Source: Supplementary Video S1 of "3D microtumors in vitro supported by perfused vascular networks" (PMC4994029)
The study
The authors grow human endothelial cells (from cord-blood endothelial colony-forming cells) with human lung fibroblasts in a fibrin gel, inside diamond-shaped tissue chambers (about 1 × 2 × 0.1 mm) of a transparent PDMS device. Each chamber connects through narrow pores to two straight microfluidic channels, and differences in medium height between reservoirs drive flow. Tumor cells can be added to the gel, and drugs tested.

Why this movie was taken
It is part of the basic description of the platform without tumor cells. 70 kDa FITC-dextran, a fluorescent tracer, is added to the medium; in the matching figure this is done on day 7 of culture. The frames are greyscale with no labels; brightness is taken to be the dextran signal, with one tissue chamber in the middle and the channels along the top and bottom edges. Endothelial cells in the matching figure carry mCherry, but no separate colour is shown here. Frame interval and scale bar are not given.

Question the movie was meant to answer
Where does the dextran go over time after it is added, and how is it distributed between the vessels and the surrounding gel?

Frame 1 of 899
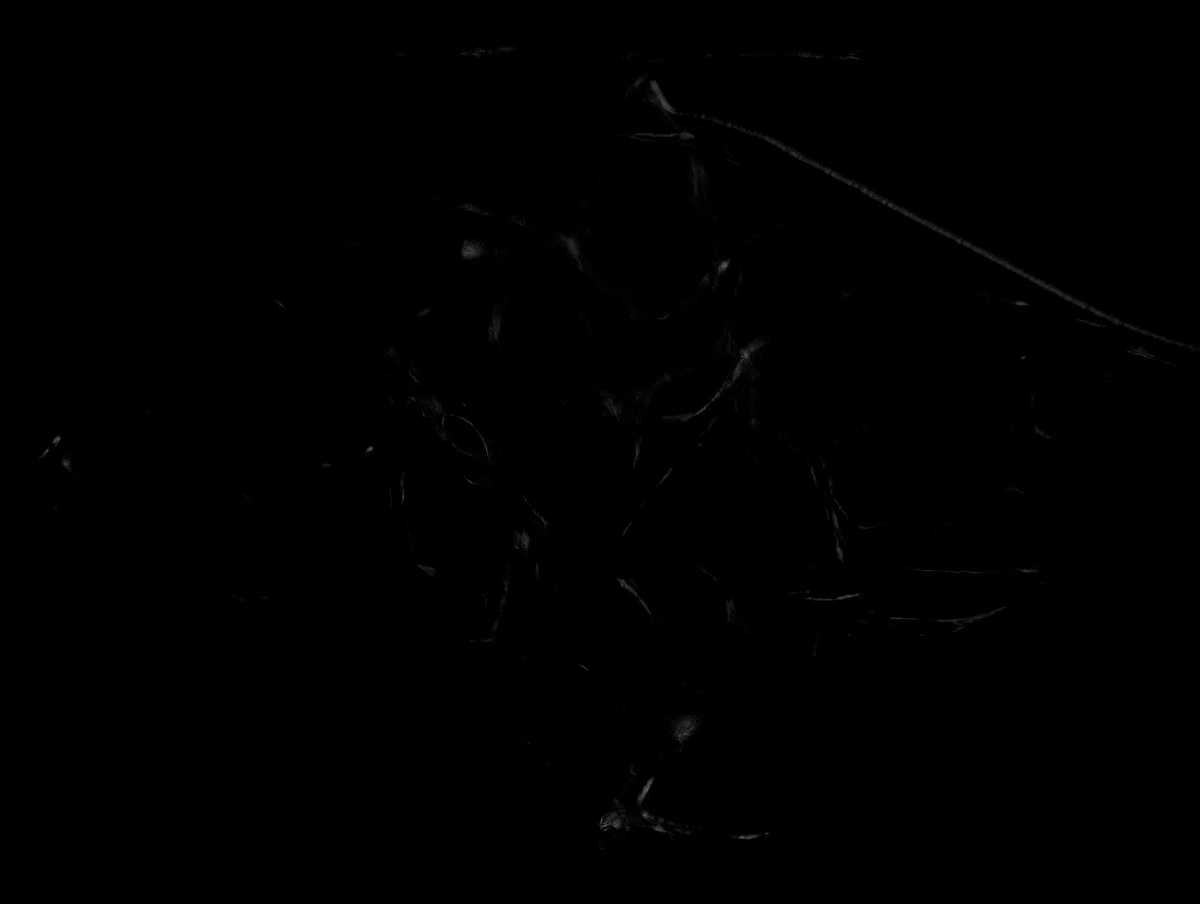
This is a living capillary bed in a chip. Endothelial cells seeded in fibrin with lung fibroblasts assemble into tubes; in co-cultures like this, fibroblasts supply matrix and growth factors that help the tubes form lumens and stabilise. At the pores, vessels can join the side channels, so a pressure difference drives medium from one channel through the network to the other, much as an arteriole feeds a capillary bed that drains to a venule. The 70 kDa dextran is close to albumin in size, so tight endothelial junctions should hold most of it inside. It therefore tests two things: which vessels are connected and perfused, and how well their walls keep the tracer out of the gel.

The tissue appears to be in its baseline state, with no tracer delivered yet: both channels are essentially dark, as is the gel, and no vessel is continuously filled. Only strong brightening reveals broken strands, loops and thin paired lines between the upper and lower pores, some probably marking vessel walls or elongated cells. Their source is probably autofluorescence or mCherry bleed-through, though a trace of early dextran cannot be excluded. The straight line along one chamber edge follows the device wall, so it probably isn't a perfused vessel. This frame shows neither flow nor barrier function yet.

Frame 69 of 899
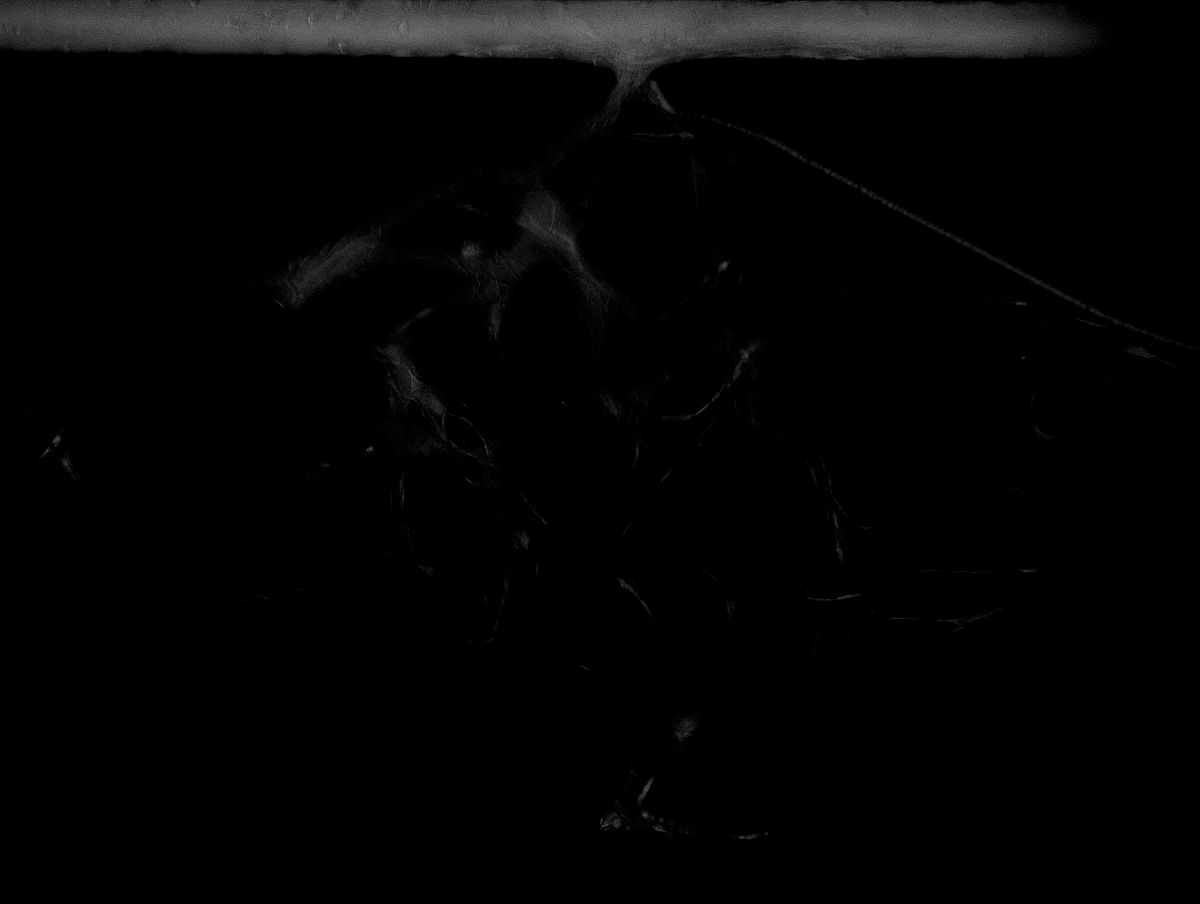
The vascular network has begun to carry dextran from the upper channel, showing that at least one vessel has opened into that channel through the pore. The channel brightens first. Tracer then appears at a wide junction and the vessel at the pore, and last, in the second half of the interval, in a long side branch and a deeper segment on the same side. Pressure-driven flow through lumens explains this better than diffusion through fibrin, because the tracer follows discrete branches rather than spreading as a halo from the pore. Distal segments outshine the vessel feeding them, probably because their lumens are wider or deeper.

The inlet is still loading at the end, and so are these vessels, although the picture dims late: the device-wall line, which carries no flow, loses about a quarter of its brightness, which hides part of the gain.

Filling is uneven: the loop on the opposite side shows no clear gain, perhaps because its resistance is higher or it isn't connected. The gel between filled vessels stays dark, so no leak is detectable yet, though faint signal could be missed. The lower channel is also dark, leaving passage through the whole bed unproven.

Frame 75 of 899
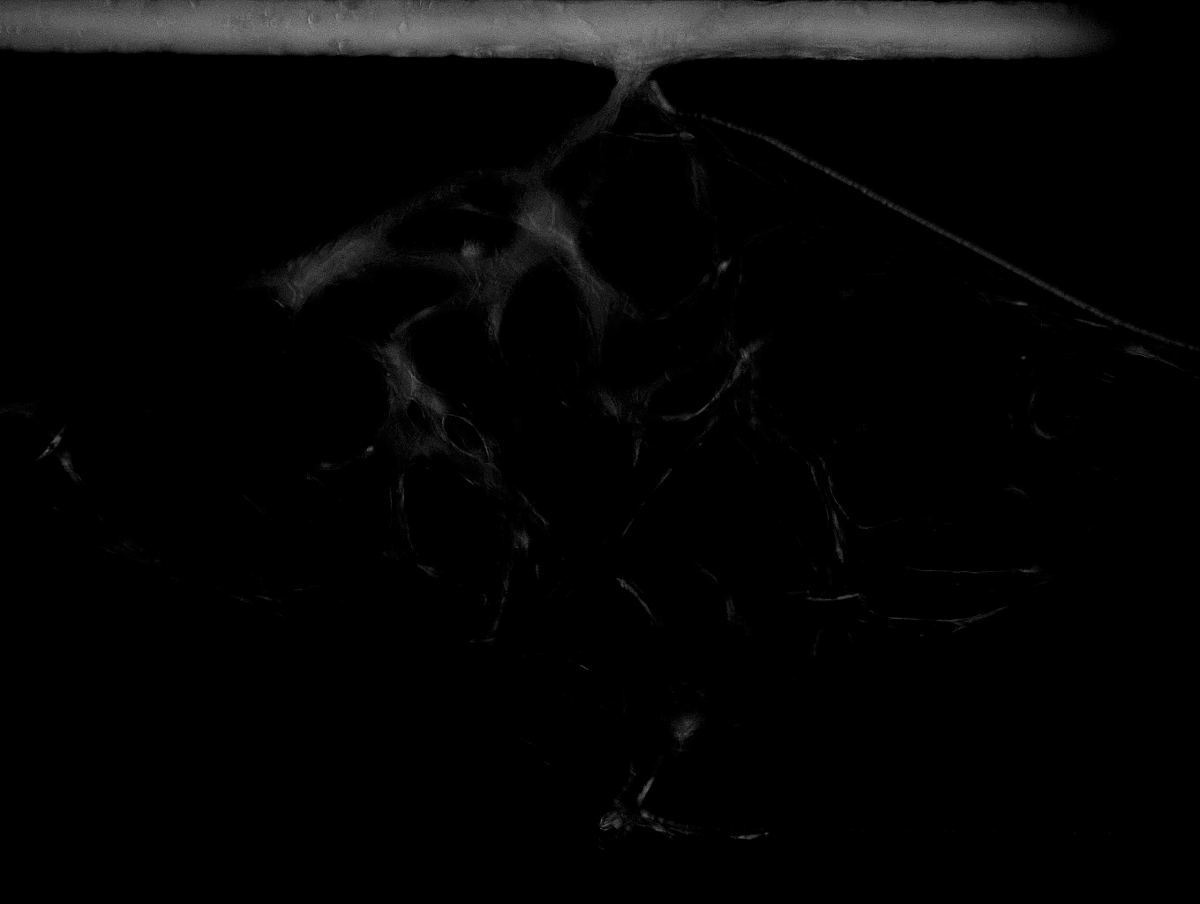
The vessels near the upper pore now read as one connected, tracer-filled plexus. The feeder vessel is continuous from pore to junction, and its upper arm joins the long side branch, closing a loop around an island of dark gel. The likeliest reading is that these lumens already held dextran and have risen above the detection limit, since no front travels along them: the gain comes in one early step, followed by a plateau.

The strands on the opposite side, those by the lower pore and the line along the device wall brighten in the same step. A wall cannot be perfused, so a change in illumination or gain probably contributes, and those distant strands cannot be counted as newly filled. More dextran arriving in the channel could add to the rise near the pore.

The gel islands stay dark with sharp vessel borders, consistent with endothelium retaining the tracer so far. The lower channel remains dark, so outflow is still unproven.

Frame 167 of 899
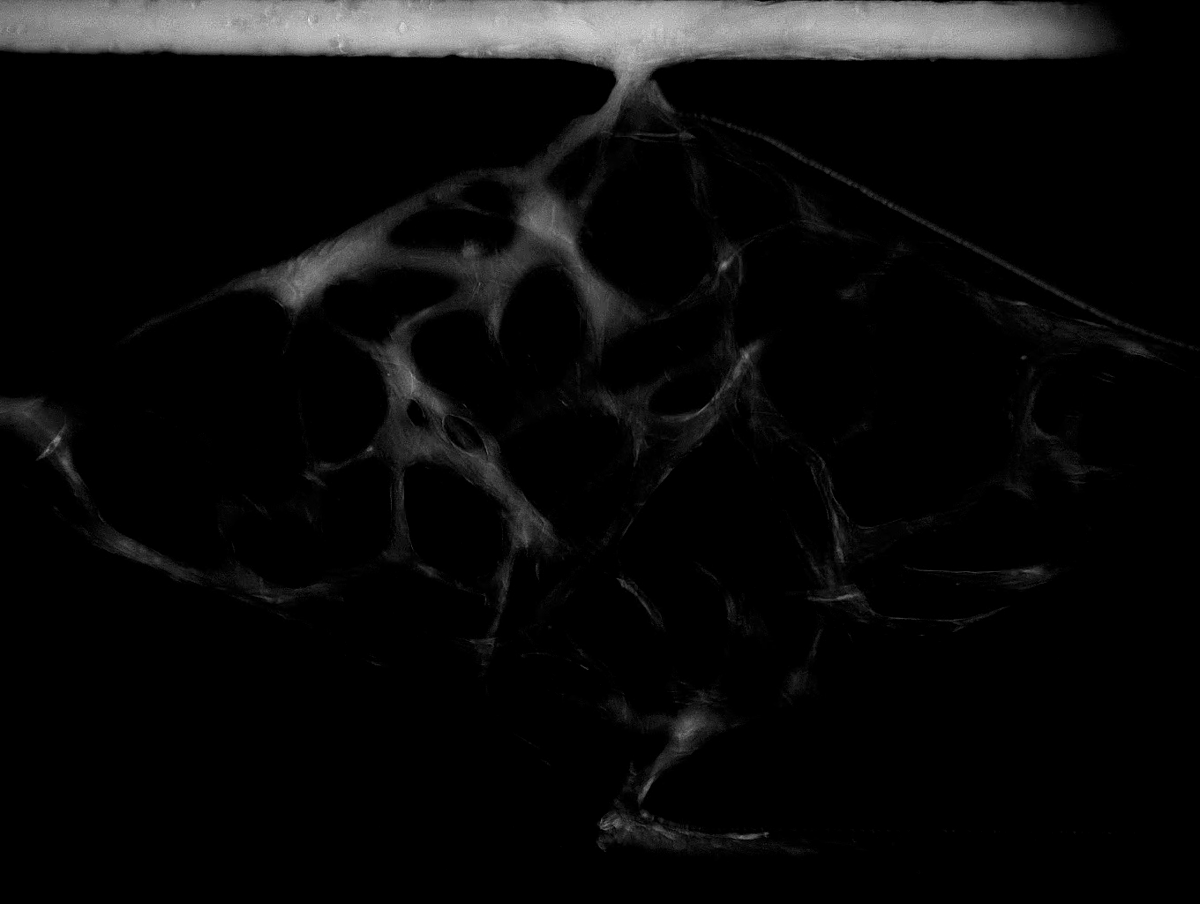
Dextran now spreads through most of the vascular network, from the plexus near the upper pore into peripheral branches and segments by the lower pore, and it is very likely already leaving. A thin tapering band grows in the lower channel from the lower pore, hugging the chamber-side wall on one side only, as outflow swept downstream would. Part of the streak there was present before any tracer and is probably cells, but the band lengthens and brightens around it. The rest of that channel is still dark.

The rise in the vessels is gradual, with no sharp front, as expected if tracer-rich medium progressively replaces clear medium along paths of unequal resistance. The wall line does not brighten this time, so illumination or gain cannot explain it.

On the opposite side, lower branches fill about when the vessel along the lower chamber wall does, and upper ones are fainter; slow or indirect perfusion now looks likelier than disconnection. The lower-wall vessel brightens strongly toward its outer end at the chamber corner, before any obvious filled link to the plexus. The vessel inside the bare device wall also brightens early at its outer corner. Both may be fed through dim branches or from beyond the field.

Gel islands stay dark and sharply outlined, so endothelial junctions are retaining most tracer, with no leak detectable.

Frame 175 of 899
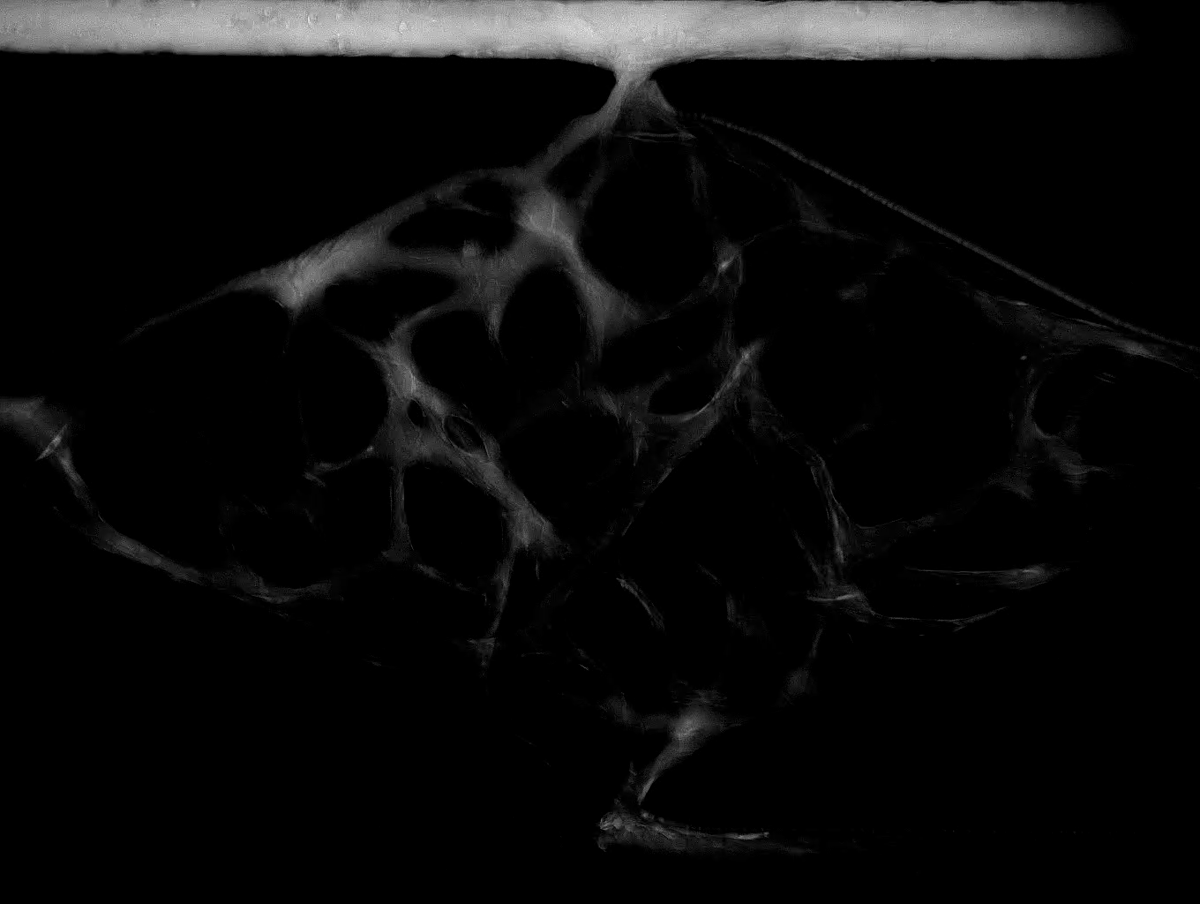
The perfused network shows no lasting change over this short interval. Dextran stays in the same connected lumens, with no newly filled branch and no advancing front. The signal rises slightly, drops abruptly and partly recovers, in vessels near the upper pore and remote strands together. The device-wall line, which carries no flow, varies with them, so this is probably fluctuating illumination or image scaling. A pulse of tracer would reach branches in sequence, and washout would not reverse everywhere at once.

This also makes the one-step gain noted at frame 75 more likely an imaging fluctuation than tracer arrival. The larger spread seen by frame 167 persists, so it still reads as real filling.

The gel islands remain dark with sharp borders, so no leak across the endothelium is detectable, though the interval is too short to test slow leakage. The outflow band beside the lower pore is still there and flickers with everything else, while the rest of the lower channel remains dark.

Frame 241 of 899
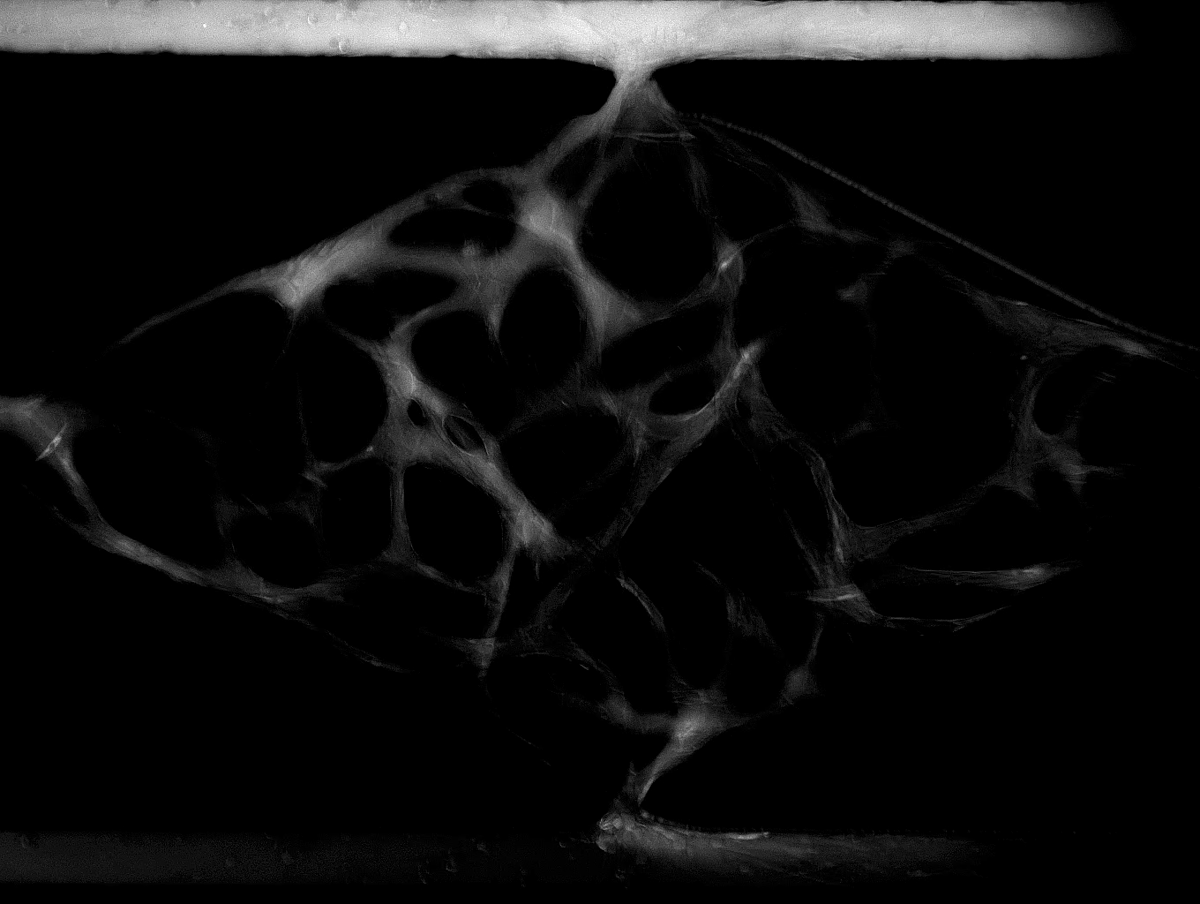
Dextran keeps leaving the tissue, and labelled medium now also arrives in the lower channel from upstream. The band that starts at the lower pore lengthens and widens along the channel, as expected if effluent is swept downstream and mixes sideways as it goes.

On the other side of the pore, signal appears first at the far end, soon after frame 200, and spreads toward the pore, still fading in that direction at the end. It is therefore not a spill from this bed moving back upstream; it probably comes from neighbouring chambers or from recirculating medium, so not all of the signal in this channel can be credited to this network.

Inside the chamber, slow paths keep filling. The diagonal vessel toward the lower pore, thin links in the lower half and branches on the opposite side gain gradually, while the wall line ends about level with the start of the interval, which argues against a gain change. The well-filled upper plexus gains proportionally less. Gel islands stay dark and sharply bordered, so endothelium still retains most tracer even as it crosses the bed.

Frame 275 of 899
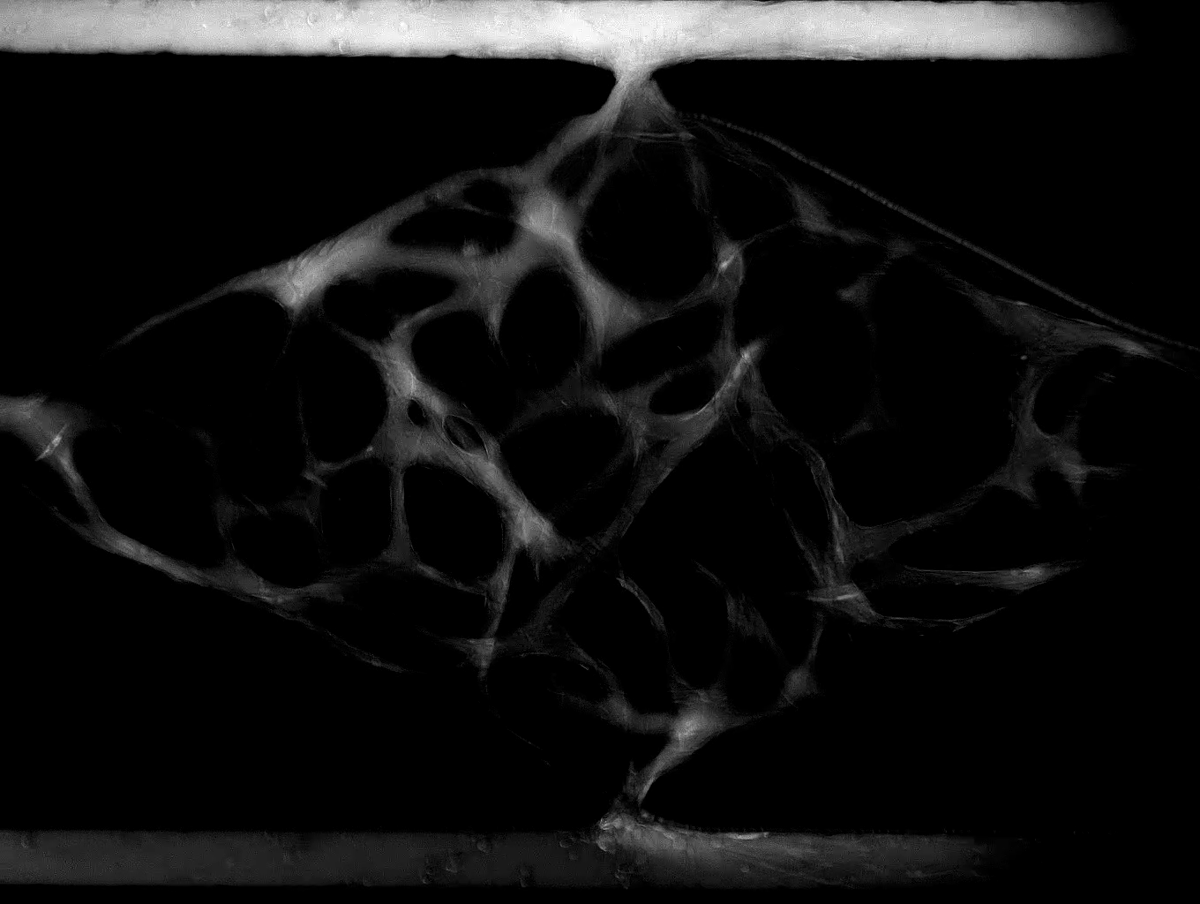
Dextran keeps collecting on the outflow side while the network goes on filling. The main gain is in the lower channel, which brightens gradually on both sides of the pore. The effluent band still starts at the pore and hugs the chamber-side wall, as laminar flow would hold it, but it now stands out against a more strongly labelled stream. On the other side the signal is strongest far from the pore and falls toward it, less steeply than before, which supports tracer arriving from upstream, probably through neighbouring chambers. The lower channel's brightness therefore cannot measure outflow from this bed alone.

Within the bed, the diagonal vessel and its links toward the lower pore gain most in proportion, so slow paths are still replacing clear medium. The plexus near the upper pore rises by roughly a tenth with the wall line unchanged, as the inlet itself still brightens; its lumens may simply be following the inlet. No major new route opens, though thin links become easier to see.

Gel islands remain dark with sharp edges, even beside the longest-filled vessels, so the endothelium still retains most tracer. The gel immediately inside the upper pore is an early exception: it carries a faint haze that doesn't yet reach into the large loop. Slow leakage below detection elsewhere remains possible.

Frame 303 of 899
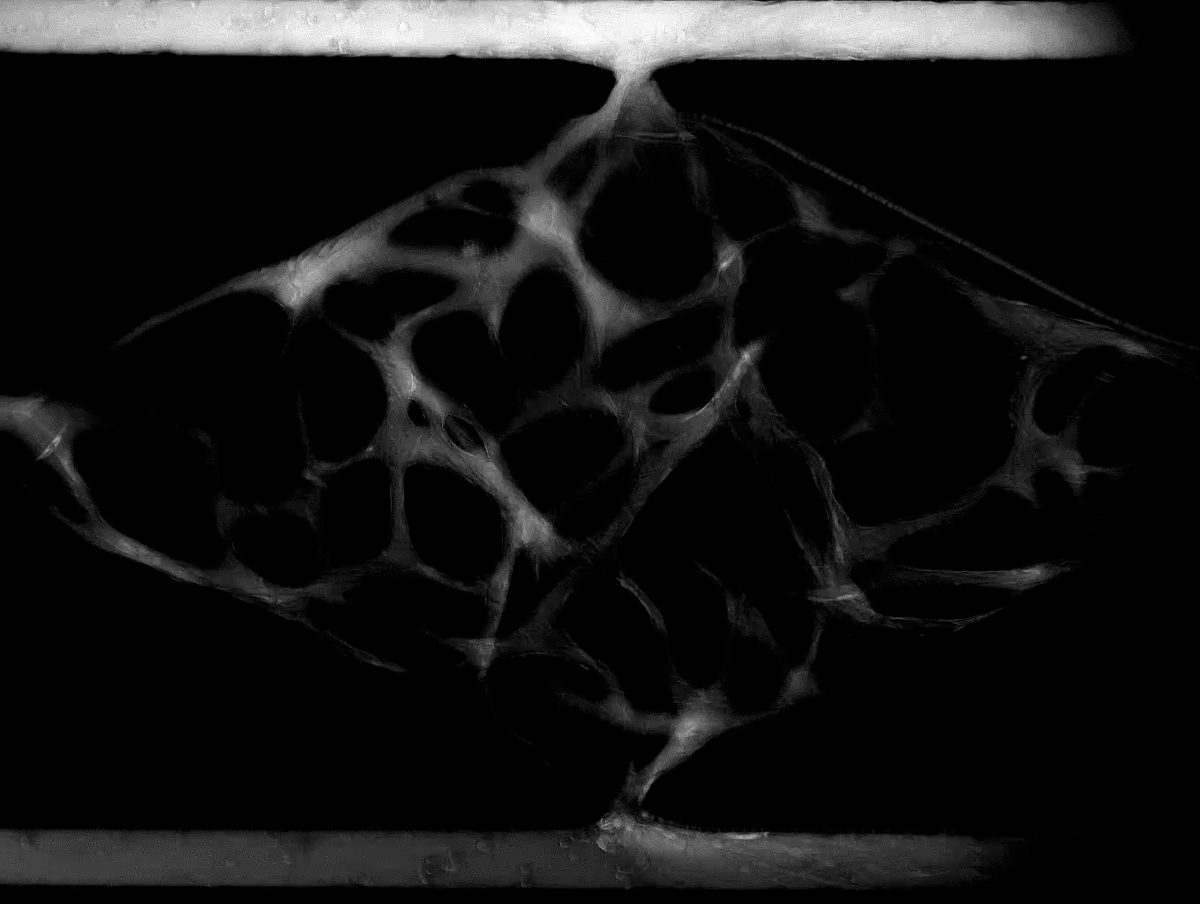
The perfused bed holds its pattern, with dextran in the same lumens as at frame 275, while the outflow channel clearly gains. The network dims and recovers twice, but remote branches and the non-perfused device-wall line fade together with the plexus, so this is an imaging fluctuation rather than pulsing flow or washout. The lower channel ends brighter on both sides of the pore, by more than half on the upstream side, although the wall line ends slightly dimmer and the vessels rise only a little. That fits continued collection of tracer from this bed and probably from upstream chambers.

Gel islands keep sharp, dark borders, so no leak is detectable across the endothelium. However, the faintest vessels nearly vanish in each dip while bright ones lose proportionally less, as if a dark cutoff were hiding weak signal. My earlier notes therefore leaned too heavily on black gel: it argues against gross leakage, but slow transport of 70 kDa dextran through junctions could sit below that cutoff.

